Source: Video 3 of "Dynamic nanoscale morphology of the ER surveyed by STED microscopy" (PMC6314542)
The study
The authors use live-cell STED superresolution microscopy (about 50 nm lateral resolution) to survey the shape and movement of ER membranes, and test how reticulon proteins, the luminal tether Climp63 and microtubules affect them. They use the name "nanoholes" for small gaps, below the resolution of conventional light microscopy, within ER sheets.

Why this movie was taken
It is part of the Climp63 experiments. A living COS-7 cell overexpresses GFP-Climp63, a treatment used to increase the abundance of ER sheets, together with SNAP-KDEL, a marker filling the ER lumen, labelled with a silicon-rhodamine dye. A single grayscale panel shows the SNAP-KDEL STED signal only. Brightness roughly follows the thickness of the ER lumen; dark places lack luminal marker, and nanoholes appear as small dark spots within a sheet. The field is about 4.8 × 1.2 µm, imaged at 37°C, 70 ms per frame, 10 frames, 0.00 to 0.63 s by the printed clock. Scale bar 0.5 µm.

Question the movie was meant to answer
In a cell overexpressing Climp63, how do individual holes in an ER sheet behave over time, in position and in persistence?

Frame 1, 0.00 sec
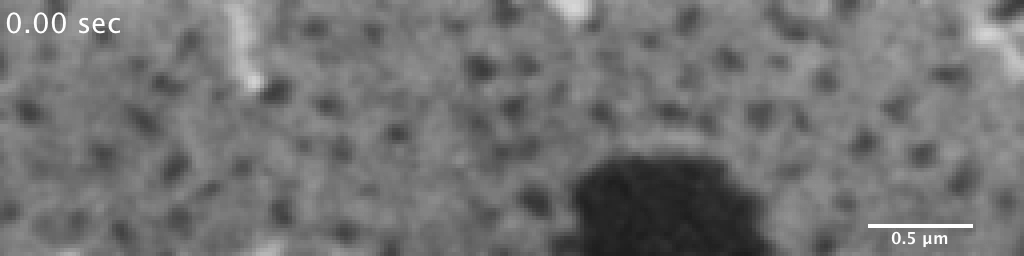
The ER of this COS-7 cell is laid out as a broad sheet: two closely apposed membranes enclosing a thin lumen filled with SNAP-KDEL. From other work, Climp63's luminal coiled coils are thought to bridge the two membranes and set their spacing, while reticulons favour the highly curved membrane at tubules and sheet edges. A true hole needs such a curved rim, where upper and lower membranes join, so overexpressing Climp63 asks whether a sheet-promoting protein leaves holes in place, and whether each one is fixed, wanders, or opens and closes within fractions of a second.

At the start the sheet is already densely perforated. Dozens of nanoholes, mostly about 100 nm across and some elongated, are scattered irregularly through fairly uniform luminal signal, so abundant Climp63 has not produced an unbroken sheet here. They are less dark than the micrometre-scale gap, probably because blur fills in such small openings, although local thinning of the lumen would look similar. The large gap is a real break in the sheet, and part of its margin is brighter, perhaps a swollen edge. Brighter strands elsewhere suggest thicker lumen or tubules crossing the sheet. One frame cannot show how long any hole lasts.

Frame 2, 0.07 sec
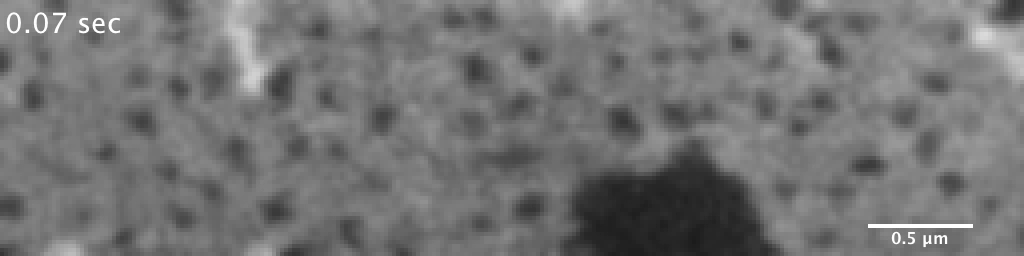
The sheet keeps its perforated organisation, but its holes and edge are moving on a scale of tens of nanometres within 70 ms. Several nanoholes stay almost in place, including one just left of the large gap. Others have probably moved by up to about 100 nm, though in such a crowded field one hole closing and a neighbour opening could look the same. The bright luminal strand at upper left barely moves, so drift of the whole cell is not the main cause. Thermal jostling of the membrane and its curved rims is a likely driver; motor-driven pulling is not shown.

The gap's nearly straight margin now has a pointed notch reaching into the sheet, while lumen has advanced on its left shoulder. This rim is therefore flexible despite abundant Climp63. A nanohole merging with the gap could make such a notch, but the two nearest holes seem to remain, favouring an edge fluctuation.

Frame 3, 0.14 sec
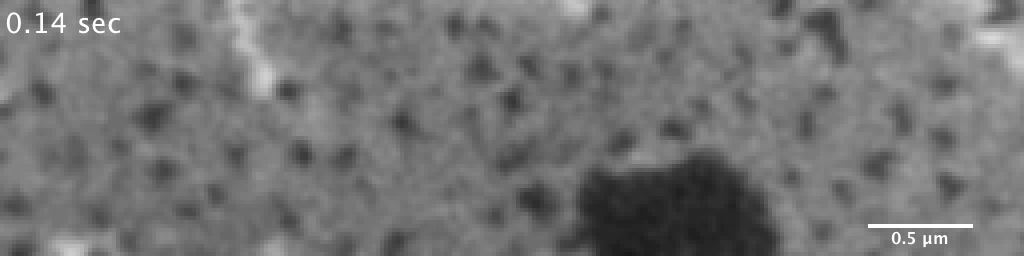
The sheet stays riddled with nanoholes while neighbouring patches of membrane move differently. On the left, the lower end of the bright luminal strand and the nanohole beside it shift the same way by roughly 50 nm, though the strand's upper end hardly moves. I earlier used this strand to argue against drift; several left-hand holes and the gap's sides now share that shift, so some common motion is likely. It cannot explain everything: the two holes just above the gap move toward it by about 75–100 nm, while mid-sheet some holes barely shift and one dark hole appears to jump by about 100 nm.

Hole size also fluctuates. The hole by the strand shrinks, and a neighbour fades as luminal marker fills its place; it may have closed, or become shallower and moved. Near the upper right, a hole becomes longer and darker, possibly by fusing with another.

The gap's pointed notch has already broadened and rounded, supporting a fluctuating rim, with line tension probably smoothing it.

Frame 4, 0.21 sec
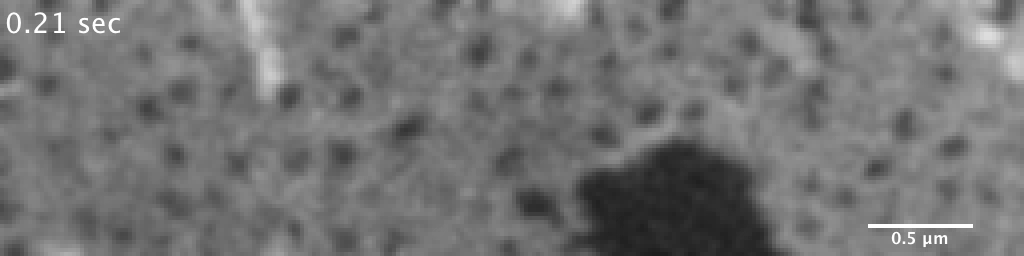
The rim of the large gap and the sheet beside it now appear to move as one unit, reversing the last interval. The gap's rounded crest has advanced up to about 115 nm into the sheet and become a peak. Three nanoholes now line that rim, and their centres lie about 155–180 nm from it, much like the nearest two in the previous frame, so the holes seem to have retreated with the edge. Which hole is which is ambiguous: the row may have slid along the rim one way by up to about 145 nm, or the other way by 130–180 nm with a new hole appearing at its end. A luminal band still separates them from the gap, so none has visibly merged with it. This fits holes carried in a fluctuating membrane patch, probably thermal, with rim tension involved.

Elsewhere, several holes persist nearly in place, including those left of the gap and beside the luminal strand, while the strand's upper part shifts by about 50 nm and straightens. Mid-sheet, one dark hole loses nearly half its contrast while a neighbour darkens slightly; partial closure and exchange between the two both remain possible.

The elongated upper-right hole I suggested might be a fusion has already thinned and partly refilled with lumen, so any merger was not stable.

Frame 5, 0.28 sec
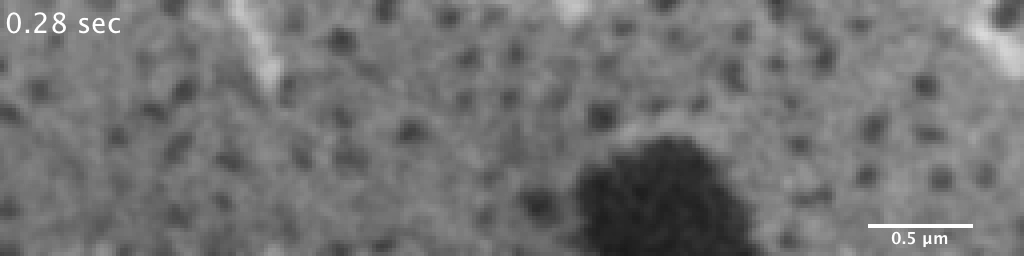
The sheet to the right of the gap now moves into it, while the opposite wall gives way much less. The right shoulder of the rim advances by up to about 125 nm, refilling that corner with luminal marker and leaving a sloping edge; on the left, the wall and crest retreat by about 30–70 nm, so the gap both narrows and shifts. Several nanoholes farther right also seem to shift toward the gap, by about 50–150 nm, though the pattern there changes so much that this matching is weak. This extends the idea of a locally moving membrane patch, probably thermal or tension-driven, and argues against uniform drift, since the hole left of the gap and a dark mid-sheet hole move only about 15–25 nm.

Those two holes have stayed recognisable through recent frames, so some last at least a few tenths of a second. Above the gap, the left hole moves away from the rim by about 80 nm and looks larger and darker, while its neighbour shrinks and fades. Partial closure, or exchange of position between the two, could explain this. The luminal band still separates both from the gap, so fusion remains unseen.

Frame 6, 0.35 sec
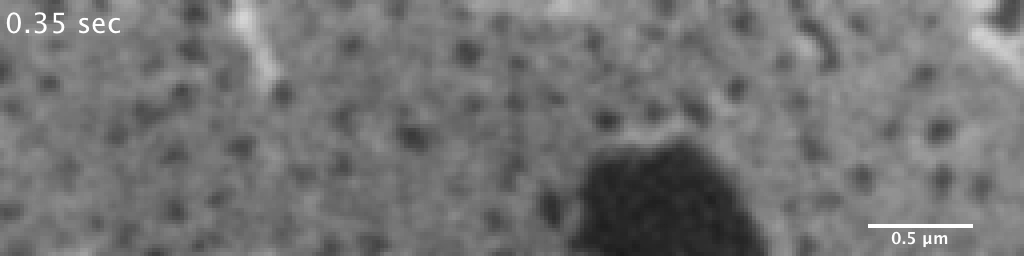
The rim of the large gap keeps changing shape while several nanoholes beside it persist. Lumen retreats from the gap's left shoulder by up to about 65 nm and advances by about 40 nm in the middle of the crest, squaring off the left corner, while the sloping right side largely holds; fluctuating membrane with rim tension remains the likely cause. Three nanoholes along the crest can be matched with the previous frame, moving only about 20–35 nm, and the right one enlarges and lengthens. This favours persistence with changing size over exchange of position there. The hole left of the gap narrows and shifts about 60 nm toward it, but a thin, dim luminal bridge still separates them, so neither it nor the crest holes has merged with the gap.

The dark mid-sheet hole again stays almost in place. Near the upper right, a curved slit about 250 nm long appears where two touching spots lay, possibly a fusion of neighbouring nanoholes, though close alignment or local luminal thinning could look similar. My earlier merger candidate at this site did not last, so this one needs later frames.

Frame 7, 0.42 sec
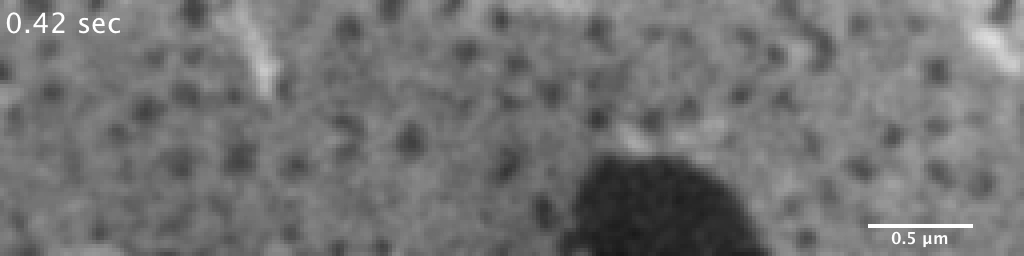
The gap's rim relaxes while the nearby nanoholes persist. Lumen refills the pointed right part of the crest by up to about 90 nm, leaving a flatter top and a sloping right shoulder, which again fits rim tension smoothing a fluctuating edge. The three crest holes remain countable, each shifting about 35–45 nm. The right one becomes rounder, so its earlier elongation was reversible. The hole left of the gap moves slightly away and its luminal bridge survives, so the approach did not lead to fusion.

The mid-sheet hole still barely moves. The curved upper-right slit remains, though its bend has changed. That makes it more durable than my first merger candidate, but closely packed holes could still look like this. Other sites are less stable: the hole beside the luminal strand pales a little without vanishing, a dark hole near the right edge loses about 40% of its contrast, and one left of the crest darkens. Partial closure and opening, changes of depth, or jumps between frames would all fit.

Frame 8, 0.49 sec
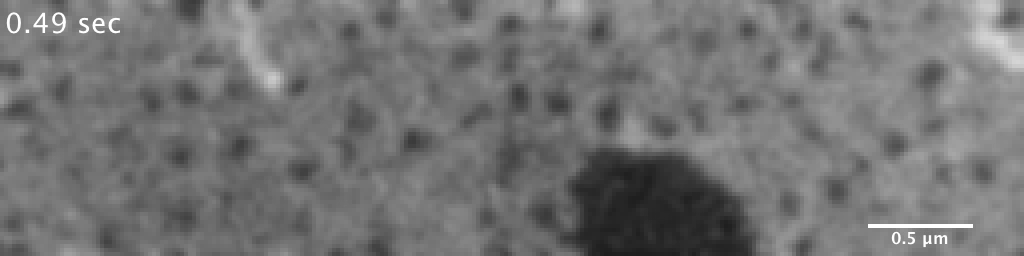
The sheet beside the gap again carries its nanoholes as a group: all three crest holes shift the same way along the rim, by roughly 45–75 nm, and stay separate from it. Their shapes change on the way, the left one lengthening and the right one thinning and fading, so the holes persist while their rims flex. Below them the gap's crest advances slightly and its left shoulder squares off again, by up to about 45 nm, so the relaxation in the last interval was temporary. The hole left of the gap stays in place but becomes shallower, and the luminal bridge beside it brightens, so it is moving no closer to fusion.

The curved upper-right slit has broken into faint separate spots, so I was too quick to call it durable; transient alignment or local luminal thinning now seems at least as likely as fusion. The hole beside the luminal strand persists, shifting about 65 nm in the same direction as the strand's lower end, whereas the one that darkened left of the crest pales again. A change of depth or exchange between neighbours could explain the second case. The mid-sheet hole flattens but barely moves.

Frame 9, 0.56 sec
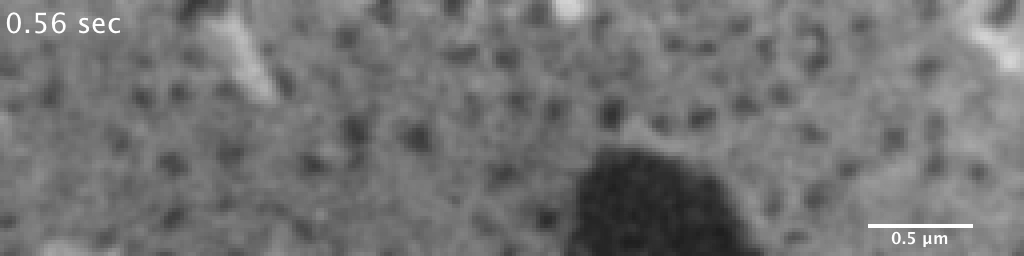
The sheet to the right of the gap again moves toward it: the right shoulder of the rim advances by about 40 nm, and several nanoholes just beyond it shift the same way by about 65–110 nm, while holes farther right barely move. This repeats the patch-like motion seen earlier, carrying holes with the membrane. The crest holes barely move: the left one darkens, and the right one, which had been fading, is dark and distinct again, so its fading was probably reversible narrowing or luminal refilling. The hole left of the gap darkens too, and the lumen between them narrows and dims to well below the sheet's level without vanishing; this is a close approach, but fusion is still not clear.

The mid-sheet hole remains in place and rounds up. A curved slit reappears at the upper right, suggesting neighbouring holes that repeatedly align or briefly connect, or one thin-lumen site that changes shape. The luminal strand broadens and shifts sideways by roughly 60 nm, its lower end extending only about 35 nm, and the hole beside it moves the same way by a similar amount, as if strand and sheet shift together.

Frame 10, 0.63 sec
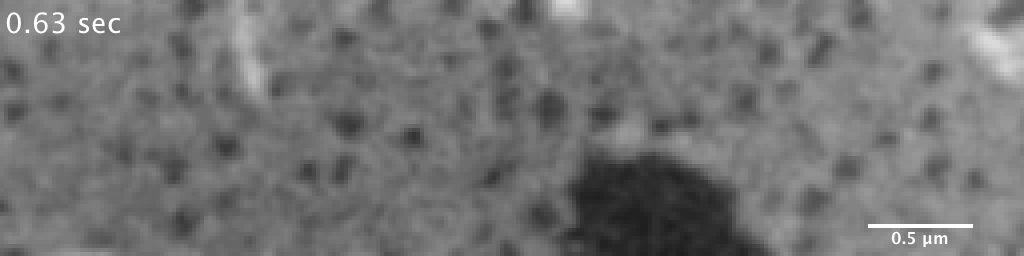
The nanoholes change size more than position over this last interval. The hole just left of the crest group darkens and widens to roughly 130 nm, while the leftmost crest hole flattens along the rim; all three crest holes move less than about 50 nm and stay apart from the gap. The middle and right ones draw to about 140 nm apart, and the lumen between them dims, so they may be briefly connecting or simply too close to separate fully. The gap's left shoulder squares off once more, so its rim is still fluctuating. The hole left of the gap moves back from it by about 40 nm and becomes paler, and its luminal bridge brightens, so that approach did not end in fusion.

The mid-sheet hole shrinks in place, and the upper-right slit shortens to roughly 170 nm, again reversibly. The luminal strand thins, so its recent broadening did not last.

Across 0.63 s, then, some holes persist throughout, jittering by tens of nanometres, probably with thermal membrane motion, while fainter ones come and go ambiguously. Abundant Climp63 neither removes nor freezes them, although without a control cell this movie cannot show whether it slows or stabilises them.

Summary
The ER of this COS-7 cell forms a broad sheet, two membranes enclosing a thin SNAP-KDEL-filled lumen, perforated by about 70–80 dark spots in every frame despite Climp63 overexpression. Each true hole should have a curved rim joining the membranes; other work suggests Climp63 bridges them and sets their spacing [PMC6931119], and that reticulons favour sheet edges [PMC5081510]. Neighbouring patches moved by tens of nanometres, sometimes carrying holes together: with the gap's rim at 0.21 s, probably toward the gap at 0.28 s and more clearly at 0.56 s, and along its crest at 0.49 s. The gap's crest was notched at 0.07 s, rounded at 0.14 s, peaked at 0.21 s and flatter at 0.42 s. Its right side refilled with lumen, mostly at 0.28 s, so the visible gap ended about 13% smaller than it began. Holes changed size and darkness, and an upper-right dark slit repeatedly lengthened and broke up at one site (0.14–0.63 s). Thermal fluctuation with rim tension is the likely cause, though motor pulling is not excluded.

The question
Partly answered. Some individual holes persist throughout: the mid-sheet hole, the one left of the gap and the one beside the luminal strand stay recognisable from 0.00 to 0.63 s, ending within roughly 80 nm of where they began. The mid-sheet hole appears to jump about 100 nm in each of the first two intervals, then moves 40 nm or less per frame. The three crest holes can be matched securely only after 0.21 s. Linking dark spots by steps under 80 nm follows 17 of 72 through all ten frames, against one when frames are deliberately mismatched, so persistence is real for at least some. The nearest spot in the next frame is typically 40–60 nm away, about half the chance distance. Holes therefore jitter, sometimes with their surroundings, and change size. Fainter holes fade or darken, as left of the crest (0.42–0.49 s), but closure, luminal refilling and jumps between frames look alike when steps approach hole spacing. Lifetimes beyond 0.63 s are unknown, and without a control cell Climp63's effect on hole dynamics cannot be judged.

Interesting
1. The crest holes and the hole left of the gap lie close to it without a clear merger. The left hole's luminal bridge dims at 0.35 and 0.56 s, then brightens as the hole backs away. Rim bending energy or scaffolding proteins may resist fusion. Confidence: moderate for the observation, low for the cause. Test: faster two-colour STED of membrane and lumen, with reticulon depletion.

2. Lumen along the gap's crest is usually brighter than the nearby sheet, by about 3–12% on average, most at 0.42 s and not at 0.07 s. The edge may be swollen, perhaps because Climp63 bridges are sparse there. Confidence: moderate that the signal is raised, low on cause, since image filtering at a sharp edge could contribute. Test: image Climp63 and reticulon with the lumen, and measure edge thickness by electron tomography.

3. Holes in one patch move together while others barely shift, as at 0.56 s, when holes just right of the gap moved 65–110 nm and those farther away about 20 nm. This suggests local membrane flow or tethering. Confidence: moderate, since frame-to-frame matching is uncertain and scanning during motion could contribute. Test: correlate hole displacements with distance at higher frame rates, with labelled microtubules, then after nocodazole or ATP depletion.

